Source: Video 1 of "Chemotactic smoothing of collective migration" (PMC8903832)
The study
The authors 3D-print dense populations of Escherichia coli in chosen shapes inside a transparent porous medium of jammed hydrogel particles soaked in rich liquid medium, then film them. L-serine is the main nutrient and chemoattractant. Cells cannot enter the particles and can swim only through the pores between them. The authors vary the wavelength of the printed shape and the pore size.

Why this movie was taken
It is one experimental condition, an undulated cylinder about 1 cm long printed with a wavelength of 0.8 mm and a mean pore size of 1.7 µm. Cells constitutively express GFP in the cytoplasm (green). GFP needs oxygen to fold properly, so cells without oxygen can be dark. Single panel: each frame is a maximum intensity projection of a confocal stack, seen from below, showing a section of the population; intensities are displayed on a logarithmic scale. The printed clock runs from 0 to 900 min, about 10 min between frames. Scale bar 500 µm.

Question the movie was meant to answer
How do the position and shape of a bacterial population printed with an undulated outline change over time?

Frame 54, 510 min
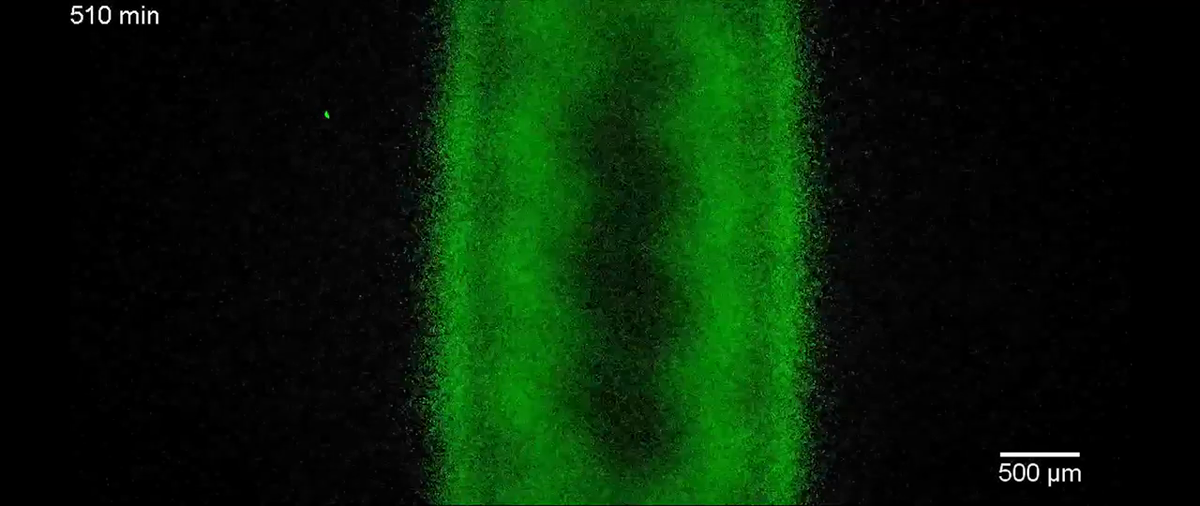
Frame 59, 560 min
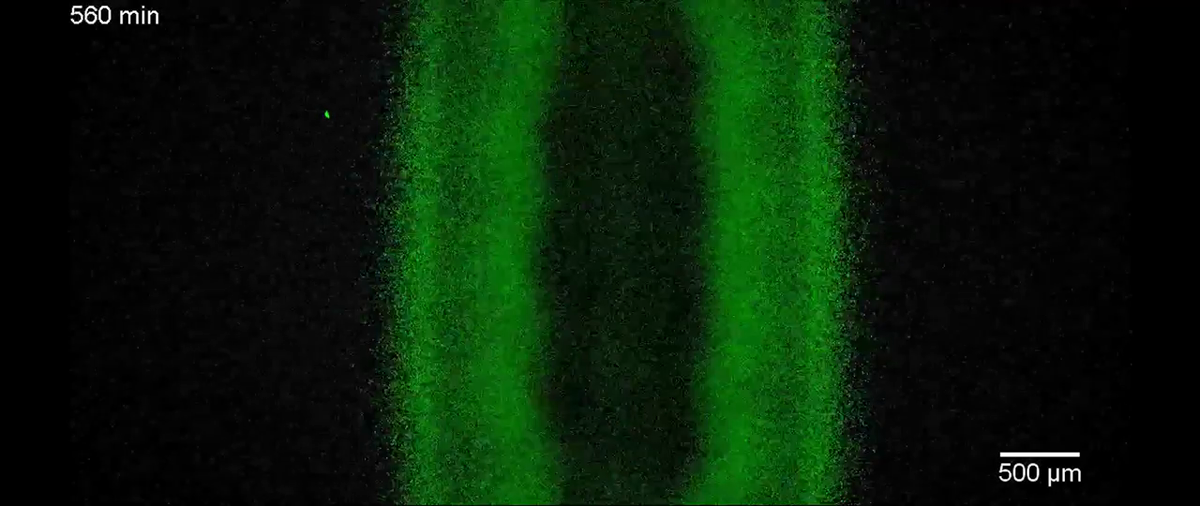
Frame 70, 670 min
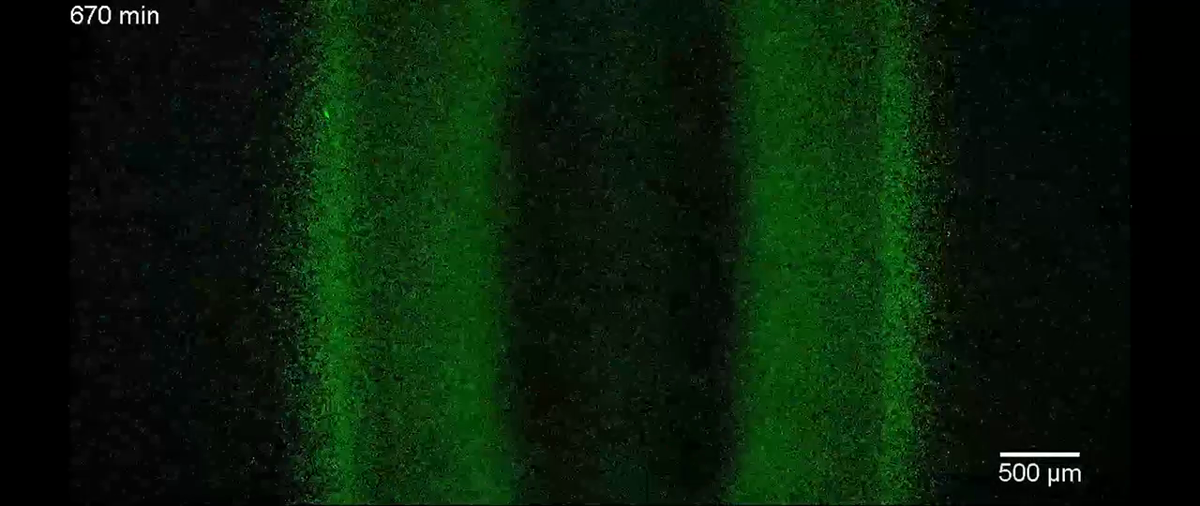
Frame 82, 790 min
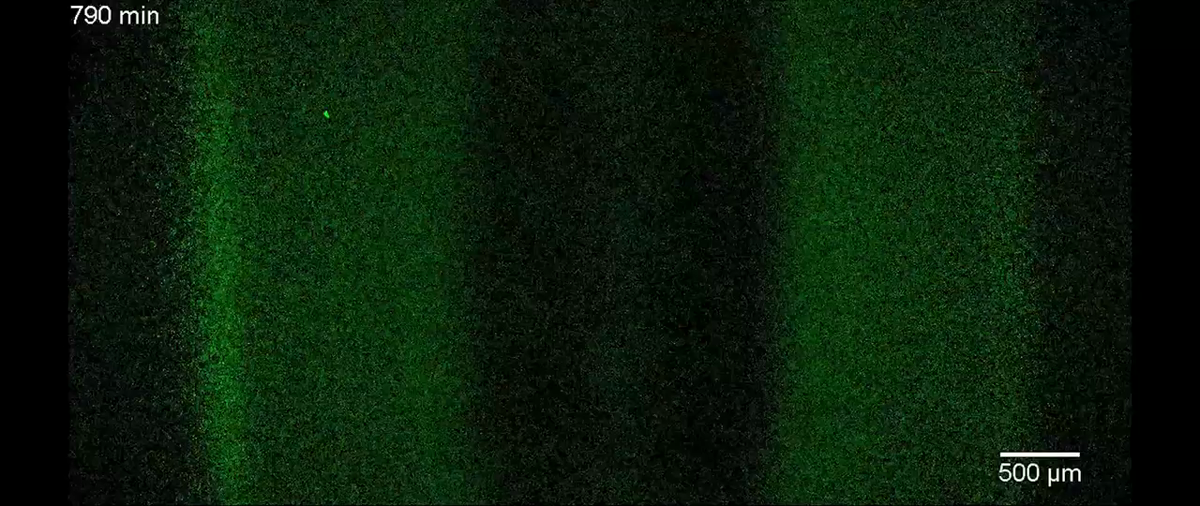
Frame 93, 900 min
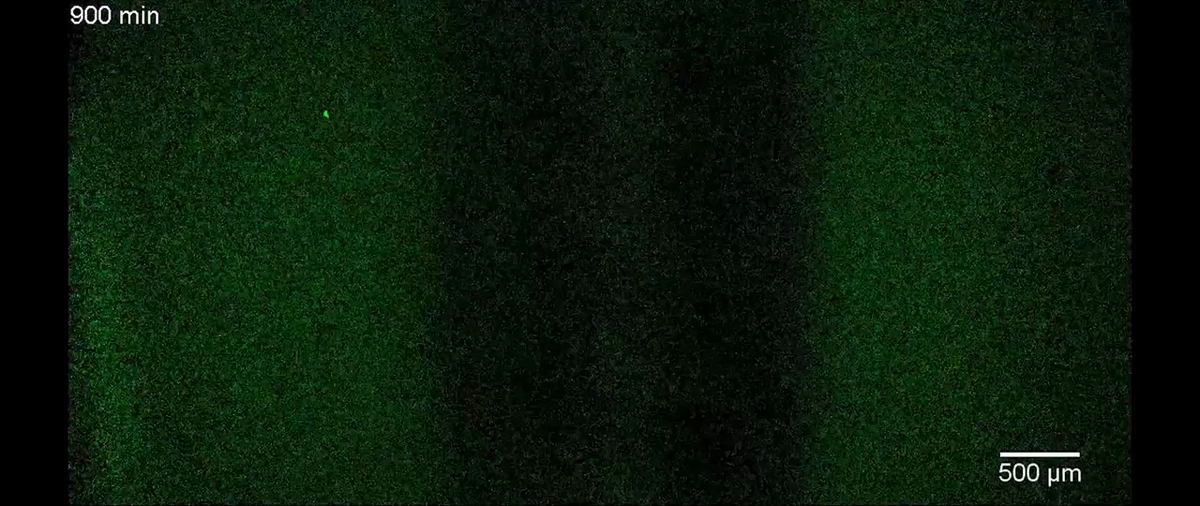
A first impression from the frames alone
GFP loss follows front passage with a delay of about five hours, lengthening late. Seen: the dark lane widens from about 0.6-0.7 mm (510 min) to 1 mm (560), 1.5 mm (670), 2 mm (790) and nearly 2.4 mm (900), with sharp borders. Its borders lie where the outer edge was about five hours earlier until roughly 790 min, then a little over six hours earlier. Established: new GFP needs oxygen to mature, but mature GFP is stable. Inference: each patch may run a local timer set when the front depletes it, such as a stored reserve, a second nutrient, acid build-up or lysis, so the lane looks slow only because it replays the front's earlier, slower advance. A diffusive oxygen boundary that merely resembles a fixed delay is the main alternative. The longer late delay could mean sparser deposited cells exhaust supplies more slowly.

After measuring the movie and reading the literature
Bacterial glow fades hours after the front passes
In both long movies examined, spots behind an advancing front of glowing E. coli mostly went dark about five to seven hours after the front reached them, but the delay was not constant and depended on how the dark edge was drawn, and the source paper already builds a delayed, local loss of glow into its model.

What cannot be tested comes first. Only log-displayed video exists, with no oxygen, acid or viability readout and no replicate, so the cause of the darkening and a true collapse on arrival time remain untested. The one test of a single fixed delay that could be run on the main movie failed at half-maximum.

When a printed population of E. coli spreads through packed hydrogel, a bright front moves out and the middle goes dark. The first reader saw the dark border replay the front's position about five hours later and suggested a local clock.

The widths are right: 0.69 mm at 510 min and 2.42 mm at 900 min. At half-maximum the lag is about 340 min when the lane opens, 291-298 min at 600-690 min, 323 at 780 and 386 at 900, on both flanks and in five of five row blocks. While the front had doubled its speed across these places, the lane slowed. Lane half-width squared grows linearly in time (22 against 83-89 um rms for one delay, with one more parameter), which favours a diffusion-like boundary.

The opposite evidence is as important. At a fixed displayed level of 35, the lag is 315-356 min for all places reached after about 205 min, nearly one delay; at level 60 it falls steadily. The shell fades throughout and the dense centre is clipped early, so brighter places should take longer to look dark. The late lengthening therefore has an uncertain size, and its reading as sparse cells exhausting supplies slowly is untested.

A long lag appears in two of two movies long enough to show it. In Video 2, same pores and a longer wave, the lane is wavy like the print and slower, as its front was. Hand-combining checks gives 400-410 min on its flanks, while fixed thresholds give a declining lag and dim concave pockets darken within about 150 min. Its late lengthening is not seen. Video 3 ends at 29 min; its centre already dims without going dark. In the Video 4 simulation, with a built-in delay, the measure finds 144-192 min, so it can detect one.

The paper, the nearest work opened, already contains the idea. Its Methods say inner cells keep their fluorescence for 2 h after depletion, then lose it over about 30 min, position by position, with oxygen shortage as a conjecture. Figure 1 does not plot the lane or its lag. What is left is a note on two movies: the lag after front arrival is hours longer than 2 h and not universal, partly because it starts at arrival rather than depletion. Score low.

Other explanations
1) Spreading oxygen-poor zone with a diffusion-like boundary, about 0.3. For: w^2 linear in time on 2 of 2 flanks of the main movie (R2 0.99), about fourfold lower rms than a single delay. Against: rests on the half-maximum border in 1 movie; fixed level 35 gives a nearly single delay; an extra free parameter; the Video 2 lane advances nearly steadily and stays wavy. No oxygen measurement. 2) Brightness and threshold effect on a log display with overall fading: very likely a contributor (about 0.8), about 0.1 as the whole story. For: the late trend changes sign with threshold. Against: the border is a real spatial edge with fitted width parameter about 50-110 um in the main movie after the lane has opened. 3) Projection geometry (a tube seen through a limited z range opens abruptly). Against: a half-height term did not improve the delay fit (best h = 0, a check, cruder tracker); z range of the movie unknown, so not excluded. 4) Photobleaching: unlikely, since the boundary moves outward from the oldest cells (inference, not tested).

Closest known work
PMC8903832 (source, opened) is nearest: same local delay-then-decay idea, 2 h from nutrient depletion; here the lag is counted from front arrival, is about 4-7 h on the measured flanks depending on position and border (longest nearest the inoculum), and is not one constant. Left as new: only those numbers. Bhattacharjee et al. 2021 (cited origin of the delay and decay): searched for, not found in the open collection, not opened, so it may already report the variation. PMC9119553 (passages read): same lab, 1.7 um pores, fluorescence profile of a cylinder at 10.75 h used for trailing density; no lag analysis in those passages. PMC12541401 (passages read): E. coli in droplets, anoxic core shown with an oxygen dye and set by diffusion and uptake; supports the diffusive rival, but there cells stop swimming and concentrate. PMC12873837 (passages read): similar hydrogel and GFP system with phage; no fluorescence-loss lag in those passages.

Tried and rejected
A first lane tracker jumped to the outer ring on the left after 660 min and a second was noisy late; both replaced by sigmoid fits. Delay plus projection-height and delay plus offset did not beat the sqrt law. The Video 2 front tracker in a check failed (stuck at 1480 um); its printed delays are discarded and arrivals from a check used by hand. Video 2 regressions are censored by the movie end and mixed with dim concave pockets: arrival explained 0.40-0.68 of darkening time, better than distance (0.34-0.46), but the residual is large and they were not used to choose a model. The very short lags in those pockets (below about 150 min) go against a single delay as measured, though sparse cells crossing a fixed threshold may explain them. In Video 3 the displayed centre brightness falls from 209 to 133 within 29 min without a dark lane; cause unknown, and it does not support hours of unchanged signal there.

